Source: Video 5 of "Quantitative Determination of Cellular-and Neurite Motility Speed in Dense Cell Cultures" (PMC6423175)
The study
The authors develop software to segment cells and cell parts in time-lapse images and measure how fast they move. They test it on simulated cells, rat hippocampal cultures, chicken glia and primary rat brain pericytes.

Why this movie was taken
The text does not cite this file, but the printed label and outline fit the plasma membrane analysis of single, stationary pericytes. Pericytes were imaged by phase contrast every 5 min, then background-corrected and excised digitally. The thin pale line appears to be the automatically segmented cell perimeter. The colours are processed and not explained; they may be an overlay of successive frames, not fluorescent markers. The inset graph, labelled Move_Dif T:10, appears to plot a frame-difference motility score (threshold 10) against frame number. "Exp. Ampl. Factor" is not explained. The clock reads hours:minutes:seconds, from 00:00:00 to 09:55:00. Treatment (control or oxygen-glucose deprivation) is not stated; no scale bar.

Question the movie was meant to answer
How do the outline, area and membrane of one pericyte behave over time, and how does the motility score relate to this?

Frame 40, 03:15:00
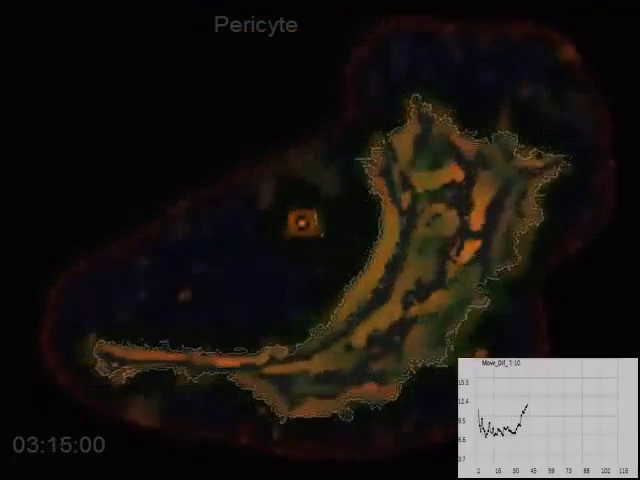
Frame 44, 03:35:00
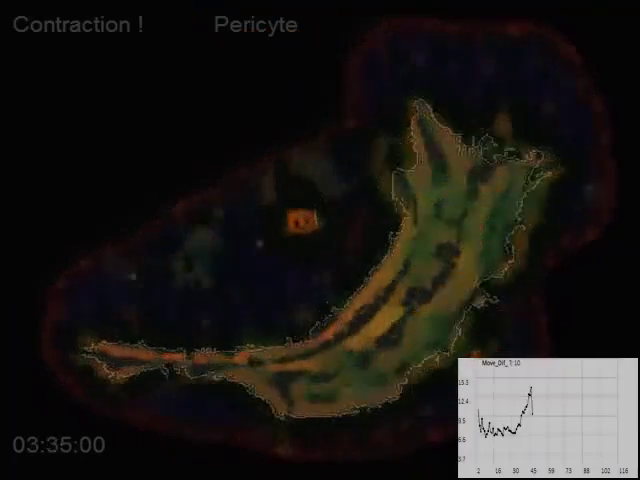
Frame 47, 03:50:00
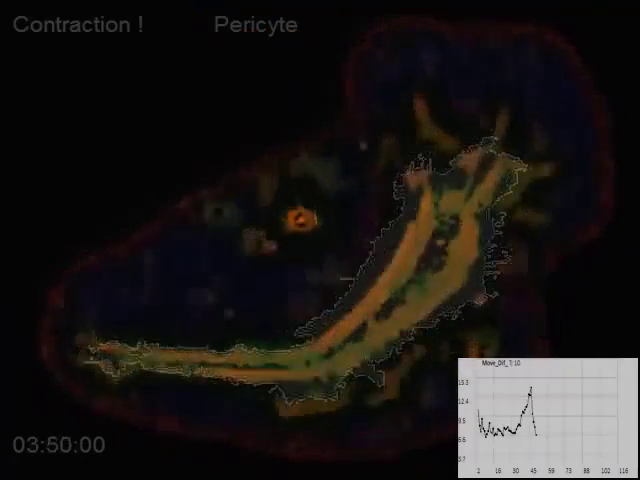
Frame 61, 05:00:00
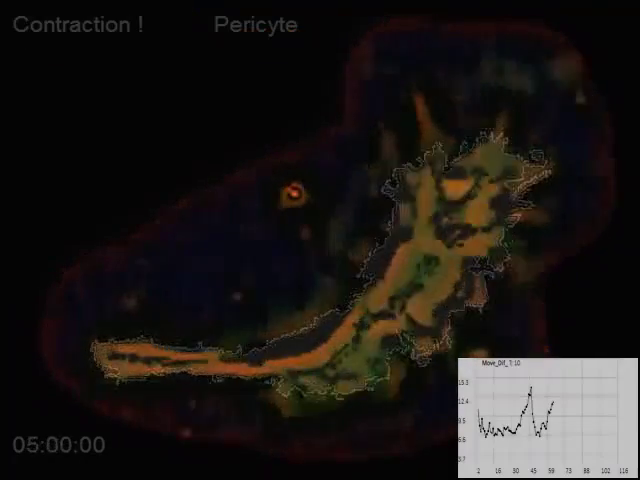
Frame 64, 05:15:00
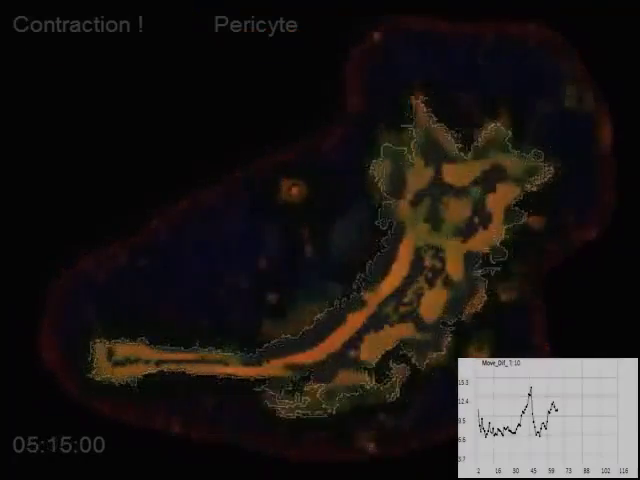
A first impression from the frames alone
Short, sharp lengthwise bars form on the same outer flank before both contractions. Seen: at about 02:50-03:20 the pericyte condenses one or two compact bars in the outer half of the fan/body, before the outline shrinks at 03:30-03:35. At about 07:20-08:20 a bar forms again at nearly the same place on the dish, before and during the outline loss from about 08:10. The sampled frames around 05:30-06:30 show patches and ridges there, but no equally compact paired bar followed by shrinkage. The notes mention bands but not a recurring precursor. Inference: cytoskeleton or thick cytoplasm may condense on the flank opposite the standing concave-side ridge. The cell would then change from one-sided to two-sided axial tension, and only then narrow. With two events, coincidence is possible.

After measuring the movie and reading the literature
Bright bars appear before one pericyte contracts twice
In one cultured brain pericyte, bright bars formed on the outer side before both of its two shrinkages, but 6 of 8 spells of such bars were not followed by a shrinkage, and the movie cannot show what the bars are made of.

The mechanism cannot be tested here. There is one cell, two contractions, processed phase contrast and no actin, myosin, height or traction signal. None of the other four movies shows a pericyte.

What is seen is this. A rat brain pericyte shaped like a boot with a thin tail shrinks twice in ten hours. Before the first shrinkage two compact streaks brighten in the outer flank from about frame 33 to frame 40. This is the strongest brightening in the measurable fan, and the neighbouring concave ridge stays steady until frame 37, so it is not a change of overall brightness. Fan area leaves its baseline at frame 39 and collapses at frames 43-47: a lead of about 25-55 minutes.

The second event is weaker. One flank bar had already stood for about an hour and a half. A brighter one appears beside it at frame 88, and fan loss starts at frame 99. Yet the flank as a whole brightens little, ranking only 12th of 60 windows, and a tile on the concave side brightens more. The bars lie 35-40 pixels from those of the first event. The recurrence is loose.

The bars are not specific. Of 8 bar bouts, 2 were followed by a large loss and 6 were not; restricted to the spread cell it is 2 of 5. Only by raising the brightness limit afterwards does it become 2 of 3. By frames, 21 of 35 with bars against 2 of 44 without preceded a loss, but these frames belong to two events and time-shifted p values range from 0.01 to 0.7.

The most economical reading, which is inference, is that the flank thickens or folds as an early part of a slow contraction. In event 1 a small area loss and a rising motility score overlap the brightening, and the contracted cell later has an outer ridge. The authors assume the cell grows taller as area falls. Chance texture remains a serious rival. Two-sided tension is unsupported: the concave ridge fades just as the bars peak, which could be a shift of load or simple dissolution.

The paper almost certainly plots this cell's contractions in Figure 8G-H, without mentioning bars. The nearest opened work shows Rho activity rising minutes before endothelial edge retraction. What remains new is a label-free bar preceding 2 of 2 contractions in a single pericyte, with most bars leading nowhere.

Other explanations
1. Wandering bright texture (organelles, nuclear rim, folds) that was in the flank twice. About 32%. For: 6 of 8 bouts without contraction, strong bars elsewhere in the cell in most frames, and weak event 2. Against: the event-1 rise is exceptional: three adjacent flank tiles +65, +45, +42, the next +26 or less, of 31 tiles.

2. Actomyosin bundles as a trigger that turn one-sided into two-sided tension. About 10%. For: lengthwise bars, lead in 2 of 2 events, later two-ridged form. The concave ridge dims from 156 (frame 37) to 133 (39) and 106 (43) while the bars peak; this could be a shift of load, or equally the old ridge dissolving, which does not fit two ridges pulling together. Against: no marker, 6 of 8 bouts without contraction.

3. Focus change or display enhancement alone. About 3%. Against: ridge and background stayed steady while the bars rose.

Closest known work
Nearest opened: PMC11378911 (passages). In single endothelial cells Rho activity builds up from about 6 min before edge retraction and myosin accumulates from retraction onset with a delay. Same: an internal change precedes retraction. Differs: molecular sensors, minutes, local edges. Left as new: only that a label-free bar in one pericyte brightened 25-55 min before fan loss in 2 of 2 contractions.

PMC6906154 (passages): same group and cell type, contraction-expansion cycle of one pericyte with outlines; no internal precursor in the passages read.

PMC4714978 (passages): arcs fuse laterally into thick contractile bundles. A possible identity for the bars, untested here.

PMC10693527 (passages): cultured human brain pericytes differ in motility and contractility; no bars in the passages read.

PMC7710677 (abstract only): Rho-driven contraction pulses in adherent cells.

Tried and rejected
Drift, colour lag, background or global brightening as sole cause: rejected. Recurrence at the same spot: rejected, about 35-40 px apart and event 2 includes a long-standing bar. Bars only before contractions: rejected, 6 of 8 bouts without one. Flank as the standout region in both events: holds for event 1, rejected for event 2 (12th of 60 windows). Statistical precursor test: threshold-dependent, two events. Other movies: no pericytes. Literature searches for a pericyte pre-contraction bar: none found.

